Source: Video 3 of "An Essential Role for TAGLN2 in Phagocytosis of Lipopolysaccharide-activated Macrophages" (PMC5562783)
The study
The authors compare peritoneal macrophages from wild-type and TAGLN2-knockout mice, with or without the bacterial product lipopolysaccharide (LPS), and test what TAGLN2 does in actin dynamics, membrane movement and the handling of particles and live bacteria.

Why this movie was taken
It is one of four matching live recordings (wild type or knockout, without or with LPS). This one is wild type: peritoneal macrophages were treated with LPS (1 μg/mL) for 24 h, and live E. coli expressing GFP were added before imaging on a confocal microscope. Left panel: GFP fluorescence (green), reporting the bacteria; the macrophage carries no fluorescent label. Right panel: greyscale transmitted-light view of the same field. The caption states 10-s intervals for 15 min, but the clock printed in the frames runs from 0 to about 29 min 54 s; the reason for the mismatch is not known. No scale bar is visible.

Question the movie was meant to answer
How do the GFP-expressing bacteria and an LPS-treated wild-type macrophage interact over time, and where and in what numbers are bacteria found relative to the cell?

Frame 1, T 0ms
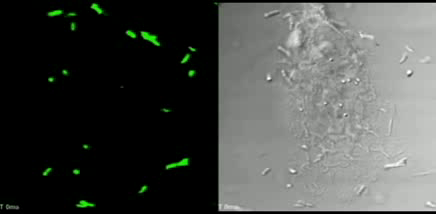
A mouse peritoneal macrophage is sharing its substrate with live E. coli that make their own GFP, so fluorescence reports bacteria and only transmitted light shows the unlabelled host cell. Macrophages normally bind bacteria through surface receptors, push actin-driven membrane around them, and seal them into phagosomes that acidify and acquire digestive enzymes. LPS, sensed through TLR4, is known to activate these cells and remodel their actin; here it acted for 24 h before the bacteria arrived. TAGLN2 binds actin, and this wild-type cell, with TAGLN2 intact, is the reference for the knockout: does it catch bacteria, and do they accumulate inside?

At the start, the macrophage is broadly spread and thin, with a ridged, net-like texture that probably reflects membrane folds and the cytoskeleton beneath. Roughly fifteen to twenty GFP-positive bacteria or small clusters lie mostly around it, several touching its margin, while its central body is almost free of GFP. Small refractile bodies in the centre lack matching bright GFP, so they are more likely vacuoles or lipid droplets than fluorescent bacteria. Contact has begun, but internalisation is not established: bacteria at the edge could be bound, passing, or lying above or below the membrane, and the confocal section may miss others.

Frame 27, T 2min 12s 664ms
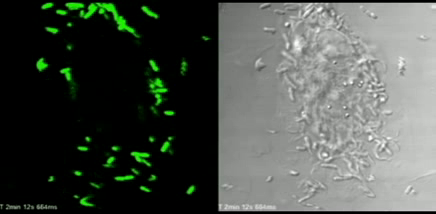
The macrophage is collecting bacteria on its surface. GFP-positive bacteria around it rise about fourfold, from roughly fifteen rods' worth of signal to about sixty, crowding its margin, its upper shoulder and the folded membrane at its lower end, while bacteria over open substrate keep changing position and do not build up. Settling or swimming probably supplies them, but the cell seems to hold them: rods on both flanks stay put from about 20 to 30 s onward, and neighbours then gather beside them. Receptor binding or bacterial fimbriae could provide the grip. Not every contact lasts, since some rods beside the opposite flank and upper shoulder leave.

The lower border changes from fine, flat ridges to coarser folds and loops among the bacteria, consistent with actin-driven ruffling, though packed rods add to that texture. Dim, blurred GFP just inside the margin probably comes from bacteria above or below the focal plane, and could include early uptake. The central body remains almost free of GFP, so this is mainly capture, without demonstrated internalisation.

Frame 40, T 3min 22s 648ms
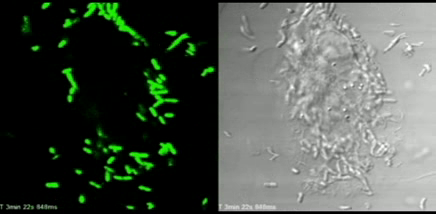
The macrophage is now holding bacteria firmly, while free-swimming E. coli keep supplying new ones. On the flank with the dense cluster, most rods keep their positions and angles for over a minute; another docks end-on at about 2 min 22 s and stays. Nearby, free bacteria leave wavy, smeared tracks, as expected for swimming cells that wobble while the confocal scans, so swimming clearly contributes to delivery. Capture remains selective or reversible: a clump at the upper shoulder lasts roughly 40 s and is gone by 3 min 22 s.

Dim rods on both flanks sharpen into bright ones, so some of the earlier blurred GFP was bacteria outside the focal plane; this does not support uptake. At the lower side, a rounded membrane loop around several rods becomes more compact, and a neighbouring vacuole-like ring disappears. Actin-driven ruffles closing or folding back could do this, though focus shift may contribute. The central body holds only a faint speck, so internalisation remains undemonstrated.

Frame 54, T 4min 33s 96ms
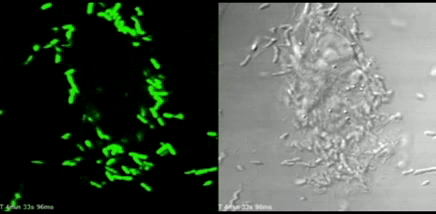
The macrophage's grip on bacteria is durable at the core of the flank cluster and looser at its outer edge. The inner rods keep their places and angles for another 70 s, as expected for multiple receptor contacts, but the outward-pointing rod, probably the one I said had docked and stayed, is lost by about 4 min 2 s, so that contact was temporary. Arrivals still outpace losses: rods join the lower margin, and several extend from the upper shoulder in the last 10 s, too recently to count as captured. A rod also appears end-to-end with an edge-bound one, too fast for division.

Faint GFP just inside the lower flank gradually resolves into small spots while bright rods outside hold steady. Bacteria being drawn into cups could do this, as could rods above or below the cell entering the focal plane. The lower membrane becomes more densely folded, probably by continued ruffling among packed rods. The centre still holds only faint specks, so uptake remains unproven.

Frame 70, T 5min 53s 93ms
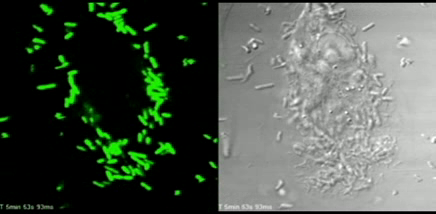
The macrophage keeps filling the sites where it already holds bacteria, while visitors at their edges come and go. On the dense flank, new rods pack between fixed ones, and the lower-border group also thickens; on the opposite flank, the anchored chain keeps its shape and gains a rod at its lower end only in the last 20 s. A compact row of rods also stays held along the upper shoulder, but the rods that reached it just before 4 min 33 s shift within 10 s and are mostly gone by 5 min 13 s, so they were visitors. This difference between core and edge could reflect local receptor density, membrane folds that trap rods, or bacteria sticking to one another.

Inside the lower flank, the faint GFP resolves into about four spots that stay put from about 5 min 13 s to 5 min 33 s, then blur again. They are probably cell-associated, but they do not move inward, and focus drift could explain the blurring. Lower membrane folds become finer and lacier around the held rods, consistent with continued ruffling. The centre remains nearly free of GFP, so uptake is still unproven.

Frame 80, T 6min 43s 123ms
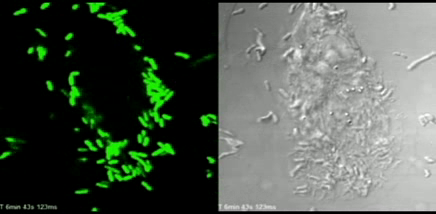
The macrophage keeps its established bacteria but gains few lasting ones, as arrivals at its looser edge come and go. The dense flank, lower group and compact upper-shoulder row hold nearly the same positions for 50 s, consistent with multiple attachments per rod. On the opposite flank, the newest rod at the chain's lower end is lost by 6 min 3 s; rods just above the chain gather then leave by 6 min 13 s. By 6 min 43 s a small gap opens within the chain, although the rods on either side of it stay in place, so one member may have tilted or left without loosening the rest.

Between 6 min 23 s and 6 min 43 s, the lower membrane loops give way to more distinct rods. Ruffles may have flattened; the probable nuclear outline stays visible and only softens slightly, so a small focus shift could also contribute. Dim GFP inside the lower flank persists without moving inward; uptake remains unproven.

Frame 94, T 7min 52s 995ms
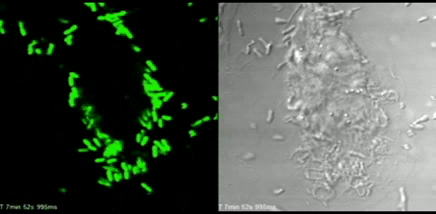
The macrophage is actively remodelling its lower edge while mostly keeping the bacteria already there. From about 7 min 13 s, the flat, rod-rich border turns into rounded folds, and by 7 min 23 s a loop projects from the lowest edge and persists. Actin-driven ruffles curling over could make such loops, though a focus change may contribute. The outermost loop shows little GFP inside, so it is not evidence of a filled phagosome. Some lower rods shift or disappear as a gap opens in that group, and the splayed cluster beside it settles into nearly parallel rods, so held bacteria can still pivot.

On the opposite flank, the chain keeps its shape despite its small gap, while visitors beside it come and go within tens of seconds. Dim GFP just below it sharpens into spots from 7 min 13 s without moving inward. The centre stays nearly GFP-free, so uptake remains unproven.

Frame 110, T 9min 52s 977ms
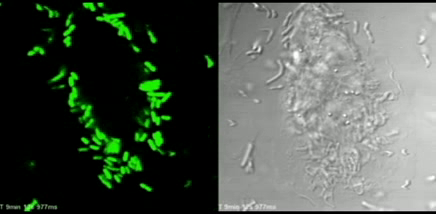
The macrophage begins drawing in the lower part of its bacterial ring while the chain and most of the dense flank stay anchored. Between 7 min 53 s and about 9 min 13 s on the printed clock, the cluster below the dense flank tightens into near-parallel rods and moves inward by about one rod length, and a rod at the top of the lower group separates from its neighbours and advances almost as far. A rod just outside the lower tip does not move, so this is not drift of the field. The textured lower border narrows by about two rod lengths at the same time, so the cell edge may be retracting and carrying attached bacteria; flattened ruffles could exaggerate that narrowing.

Higher on the dense flank, several slanted rods swing into a compact bundle pointing toward the cell between about 8 min 13 s and 8 min 33 s, and stay there. Membrane pulling, swimming force or rod-to-rod adhesion could align them; alignment alone is not engulfment. The projecting lower loop gives way to irregular, open folds, consistent with a transient ruffle, and by 9 min 13 s a rounded outline surrounds nearby rods, either a forming phagocytic cup or overlapping folds. The centre remains nearly empty, so uptake is still unproven.

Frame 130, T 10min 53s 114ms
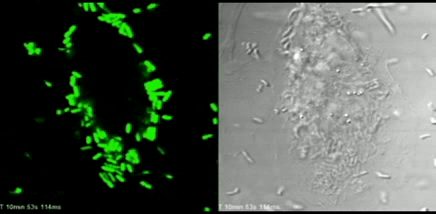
The macrophage now draws one bacterium inward faster than the rest of its lower ring. The printed clock puts the previous view at about 9 min 13 s, not 9 min 53 s. Since then, a rod between the lower group and dense flank has moved nearly three of its own lengths toward the cell centre along its long axis, fastest at about two lengths per minute up to 10 min 13 s. Its neighbours follow by half to one length: loose rods on the lower dense flank draw together into a compact knot, which leaves behind a dim rod that stays fixed, probably stuck to the substrate. This is far slower than swimming. Retrograde actin flow or a retracting edge dragging surface-bound rods could explain the shared movement, and a phagosome could carry the fastest one; a rod gliding by itself is less likely. It stays sharp and bright, but that cannot tell inside from outside, so uptake remains unproven.

The rounded outline at the lower border dissolves into fine, lacy folds by 9 min 43 s, although its rod cluster persists, weakening the phagocytic-cup suggestion and favouring transient ruffles. The deeper centre remains nearly GFP-free.

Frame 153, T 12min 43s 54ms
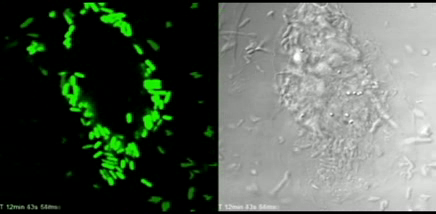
The macrophage is still carrying the lone bacterium inward, but more slowly: the rod advances about one of its own lengths in 110 s, compared with nearly three in the previous 100 s. It now lies among stationary refractile bodies well within the cell outline. The compact knot on the lower dense flank shifts slightly farther in the same direction and has closed up against the rods above by about 12 min 3 s, whereas the main cluster higher on that flank stays anchored. Such shared, local motion favours actin flow or a retracting edge dragging surface-attached bacteria, although a phagosome could still carry the lone rod. Its steady GFP shows no sign of digestion; uptake remains unproven.

On the opposite flank, the single-file chain gains neighbours from about 12 min 23 s and becomes a ring-shaped group, too recently to count as lasting capture. A much longer, probably filamentous bacterium slides along the dense flank without stopping and with little GFP in this section, so fluorescence misses some bacteria.

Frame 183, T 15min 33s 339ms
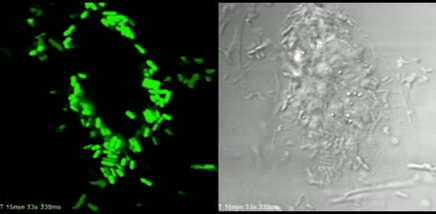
The macrophage's inward transport is stalling. The lone rod creeps in by about half its length until around 13 min 33 s, then stops and pivots from lengthwise to oblique. The lower dense-flank knot slows too, after closing into a rounded mass, and the nearby lower group has edged inward and tightened. This shared slowdown fits a common actin or membrane flow fading toward the thicker cell body, as in other spread cells, though a phagosome could also stall. Pivoting suggests a single tether or a loose vacuole; bright GFP settles neither.

On the opposite flank, the ring loses its outer rods and returns nearly to single file, so those neighbours were visitors. Below the chain, a long-held clump opens after 14 min 43 s, leaving two rods in line, so even established groups can rearrange or lose members. Blurred GFP inside this flank thickens but stays against the margin, consistent with bacteria stacked at another depth. The deeper centre remains GFP-free; uptake is still unproven.

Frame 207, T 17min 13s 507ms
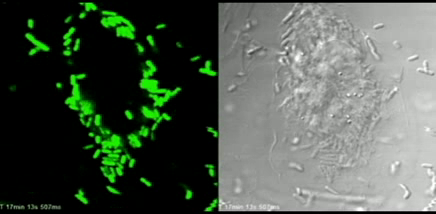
The macrophage's inward transport has essentially stopped, and the main movement is now held bacteria turning at their attachment sites. The lone rod stays put and swings slightly back toward lengthwise, consistent with a loose tether or a roomy vacuole, while the lower dense-flank knot gradually flattens from a rounded mass into an oblique bundle. (The printed clock puts the previous view at 15 min 13 s.)

At the upper shoulder, the innermost rods and the single rod below them reorient between 16 min 33 s and 16 min 53 s, just as a long bacterium appears alongside. It may have bumped them, though host membrane movement could also turn them. The opposite flank's upper edge gains rods from about 16 min 13 s that are still there at 17 min 13 s; a new outward-pointing rod on the dense flank is too recent to call captured. The deeper centre remains GFP-free, so uptake is still unproven.

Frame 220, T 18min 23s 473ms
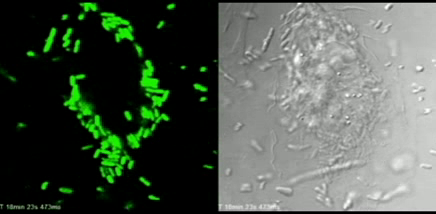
The macrophage keeps its core bacteria while its edge contacts turn over. The lone rod holds its place and angle for the whole 70 s, so the inward transport stays stalled. The outward-pointing rod on the dense flank no longer points outward at 17 min 23 s and never regains that pose, so it left or pivoted in. A short rod appears beside the knot below from 17 min 43 s and stays. At the upper shoulder, the compact block splays at about the same time without dispersing, consistent with rods pivoting on surviving attachments. Some upper-edge rods on the opposite flank that I counted as gains are gone by then.

A crossed group on open substrate, away from the cell, also keeps its position until about 17 min 53 s, then breaks up, and that same spot has held bacteria, with changing members, for more than ten minutes. Bacteria can therefore persist without touching this macrophage, so long residence alone is weak evidence of receptor capture; the crowding along its margin is stronger. A long, GFP-poor, probably filamentous bacterium swings against the lower tip without displacing the held rods. The deeper centre remains GFP-free, and uptake is still unproven.

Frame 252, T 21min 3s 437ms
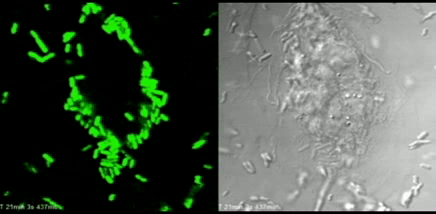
The macrophage adds few bacteria to its margin and draws none further inward; it has settled into a mostly fixed ring of attached rods. The lone rod stays put for another 160 s and only tilts back toward oblique, so its tether or vacuole still allows turning. Inside the lower dense flank, a blurred GFP patch shrinks and dims while the rods around it stay sharp. Those bacteria may have shifted in depth or been lost; digestion is possible but not shown.

Off the cell, a short rod keeps its place on open substrate beside a long one that tilts and kinks about a fixed lower end, so bacteria hold on there too. A passing clump near the lower tip at about 20 min leaves within 30 s. The GFP-poor filament swings widely while one end stays near that tip, as if caught there. At the upper shoulder, rods close the gap to the rod below only in the last 30 s. The deeper centre remains GFP-free, and uptake is still unproven.

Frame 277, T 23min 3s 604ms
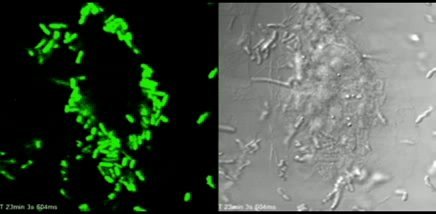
The macrophage's margin is now almost static, and the liveliest behaviour belongs to a bacterium tethered on the open substrate. Just outside the upper edge of the chain-bearing flank, a long rod keeps its lower end in place for two minutes while its upper part swings from one side to the other and kinks. Flagellar force on a cell stuck by one pole could do this, and the kink suggests two cells linked end to end. Thin strands run past this spot, possibly cell processes or fibres, and could be what it sticks to. Other bacteria crowd around it by 23 min 3 s, narrowing the gap to the macrophage, but too recently to count as captured.

The GFP-poor filament leaves the lower tip after about 22 min 3 s, so its hold was temporary; a similar one touches the chain-bearing flank only at the end. Lower rods splay late. The lone rod stays put, and its GFP is about a tenth weaker by the end, too small a change to interpret alone. Blurred GFP remains against the margin and the deeper centre is GFP-free, leaving uptake unproven.

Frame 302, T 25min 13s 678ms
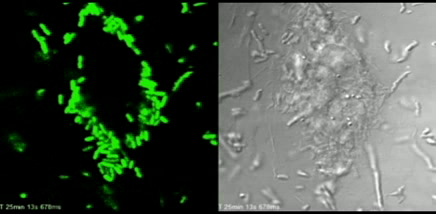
The macrophage keeps its ring of bacteria nearly unchanged but converts few new contacts into lasting attachments. On the dense flank and at the lower border, individual rods hold the same places and angles for over two minutes. The lone rod does not move, but its GFP keeps weakening, by roughly a sixth. Free bacteria still reach the margin, so scarce supply does not explain the plateau. Limited free binding sites are one possibility; brief, glancing contacts are another.

The clump below the lower tip is gone within 20 s. Visitors also leave the dense flank's outer edge by 24 min 23 s, and the crowd around the tethered rod disperses by 23 min 43 s. That rod alternates between straight and zigzag shapes while staying nearby, as expected for linked cells flexing or wobbling during the scan. In transmitted light, a thick, rod-like projection with no clear GFP of its own stays on the lower chain-bearing flank; it could be a GFP-poor bacterium above the section or a membrane ridge. A small rod outside that flank and a long one touching the dense flank are too recent to count as captured.

Blurred GFP stays marginal and the deeper centre remains GFP-free, so uptake is still unproven.

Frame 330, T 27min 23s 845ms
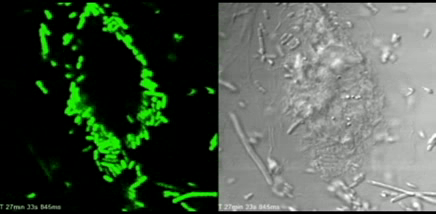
The macrophage still holds its bacterial ring, with local adjustment but no new inward transport. The dense-flank and lower-border rods keep nearly the same arrangement to 27 min 33 s on the printed clock. Toward the upper shoulder, rods shift and narrow the gap to the dense flank, so attachments still have some play. The lone rod stays put but loses about a third of its remaining GFP. Its outline stays sharp, its neighbours do not fade, and the nuclear outline and refractile bodies remain clear, so neither whole-field defocus nor bleaching explains this well. The rod may be tilting or leaving the section, or losing GFP signal: phagosomal oxidants quench GFP in bacteria engulfed by neutrophils [PMC9900177], and acid can dim it. Fading fits uptake but does not prove it.

Long, probably filamentous bacteria gather beyond the lower tip. At least one shines brightly, while another that reaches toward the tip shows little GFP, so low GFP is not a property of all filaments. They could differ in expression, viability or depth. A GFP-positive group meets the lowest held rod only in the last view, and small rods enter the gap beside the tethered rod equally late; neither counts as captured. The deeper centre remains GFP-free, so uptake is still unproven.

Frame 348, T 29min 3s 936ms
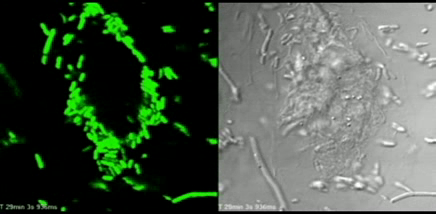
The macrophage ends this interval much as it has been for several minutes, with a dense band of bacteria held around its margin and almost none deeper in. One part of the dense flank still rearranges: from 27 min 33 s to 28 min 33 s its topmost crosswise rod tilts steadily and the square-cornered outer group loosens, while the rods just above stay fixed. This fits a rod pivoting on a remaining attachment, pushed by its own flagella or pulled by membrane.

The group that met the lowest rod leaves within about 40 s, so it was a visitor. New clusters reach the lower tip and approach the dense flank in the last 20 s, too late to judge. The bright filament beyond the tip lies still, probably stuck to the substrate.

The lone rod stays put and fades further, with some flicker: it has lost roughly two-thirds of its signal since about 21 min, while neighbouring rods stay bright. Loss of GFP inside a phagosome would do this, and so would the rod sinking out of the section or dying, so it is the best hint of uptake so far but not proof. Durable attachment and brief inward transport are shown here; internalisation is not. Comparing TAGLN2's role still requires the knockout recordings.

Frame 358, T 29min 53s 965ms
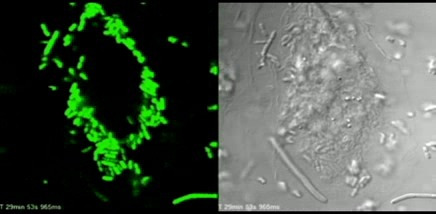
The macrophage ends the recording with its bacterial ring intact and no new inward transport. The dense flank and lower border keep nearly the same arrangement for the last 50 s, and the lone rod stays put, now faint. Late arrivals mostly prove to be visitors: the GFP-positive cluster approaching the dense flank is gone within 10 s, and the GFP-positive rods at the lower tip also move off or change. Other bacteria, seen mainly in transmitted light and so probably above the section, touch the dense flank's outer edge until the end. Beside the chain, loose rods regroup between 29 min 33 s and the end, and small rods appear by the tethered one, too late to call captured. A GFP-poor filament drifts end-first up to the lower border, equally late.

The margin now carries roughly ten times the GFP-positive area it had at the start, while the surrounding substrate stays sparse. Receptor binding, folds, or wedging beneath the cell's edge could each make such a ring. A GFP-free centre in one section cannot exclude bacteria at other depths, so internalisation remains undemonstrated.

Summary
Macrophages bind bacteria through surface receptors and use actin to push membrane around them; LPS is known to activate this machinery. Here, a spread macrophage begins with fifteen to twenty GFP-positive E. coli or small clusters in view, mostly around it. By 2 min 12 s about sixty crowd its margin, and by 6 min 43 s they outline much of it. Free-swimming bacteria supply the ring; many visitors leave within tens of seconds, while core rods keep their places for minutes. The lower membrane ruffles and loops until about 9 min 43 s, without a confirmed phagocytic cup.

From about 8 min, the ring's lower end draws inward. One rod leads, moving nearly three of its own lengths between 9 min 13 s and 10 min 53 s, then slowing and stopping near 13 min 33 s; neighbouring clusters follow while rods on the substrate stay behind. The lower border narrows over the same period, so edge retraction, as well as actin flow, could have carried attached bacteria. Afterward the ring mostly packs, pivots and exchanges loose members. From about 21 min the lone rod fades in place. The macrophage ends with roughly a hundred or more bacteria at its margin and a nearly GFP-free centre.

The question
The movie answers this partly. It clearly shows accumulation: the GFP-positive area around the macrophage rises about fourfold by 2 min 12 s and roughly tenfold by the end, most of it in the first 7 min. Overlap prevents an exact count. Many attachments last minutes, although others are brief; bacteria also lodge at one spot off the cell for many minutes, so residence alone does not show receptor binding. One rod lies clearly inward of the ring from about 10 min and is only faint at the end.

Internalisation is not shown: neither the membrane nor phagosomes are labelled, and one section misses other depths. In the matching recordings, the untreated wild-type cell also gathers bacteria along its margins, and the LPS-treated knockout field shows scattered bacteria without such a ring; one field each, at different scales, cannot establish an effect of LPS or TAGLN2.

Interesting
1. The lone rod travels inward with its neighbours, stalls, pivots, then loses at least two-thirds of its GFP while neighbouring rods stay bright and the cell's refractile bodies stay in focus. Shared actin flow or edge retraction is the likelier cause of the movement, with moderate confidence. The fading could be GFP loss in a phagosome, as oxidants cause in neutrophils [PMC9900177], or a change in depth; uptake of this one rod is therefore possible, not shown. Membrane, F-actin and pH labels with z-stacks, a second stable bacterial dye, and antibody staining of external bacteria without permeabilisation would test this.

2. The ring grows quickly, then slowly, although free bacteria keep arriving. Binding sites may fill, or bacteria may wedge at the cell's edge. In other macrophages, single filopodium-fimbria contacts with E. coli last up to 40 min without uptake until a lamellipodium pushes beneath [PMC3791455], which would fit long-held, uningested rods. The near-plateau is fairly secure, its cause uncertain. Adding a second-colour strain late, and comparing nonmotile or fimbriae-deficient E. coli and receptor blockade, would separate these.

3. Long, probably filamentous bacteria appear repeatedly; some are bright and others GFP-poor, as at the lower border in the last frame. They may differ in expression, viability or depth. In THP-1 macrophages, engulfment falls as E. coli length rises [PMC11410268], so length may hinder uptake here too. Their presence is fairly certain, these meanings are guesses. Viability and DNA stains, z-stacks and macrophage-free controls would help.

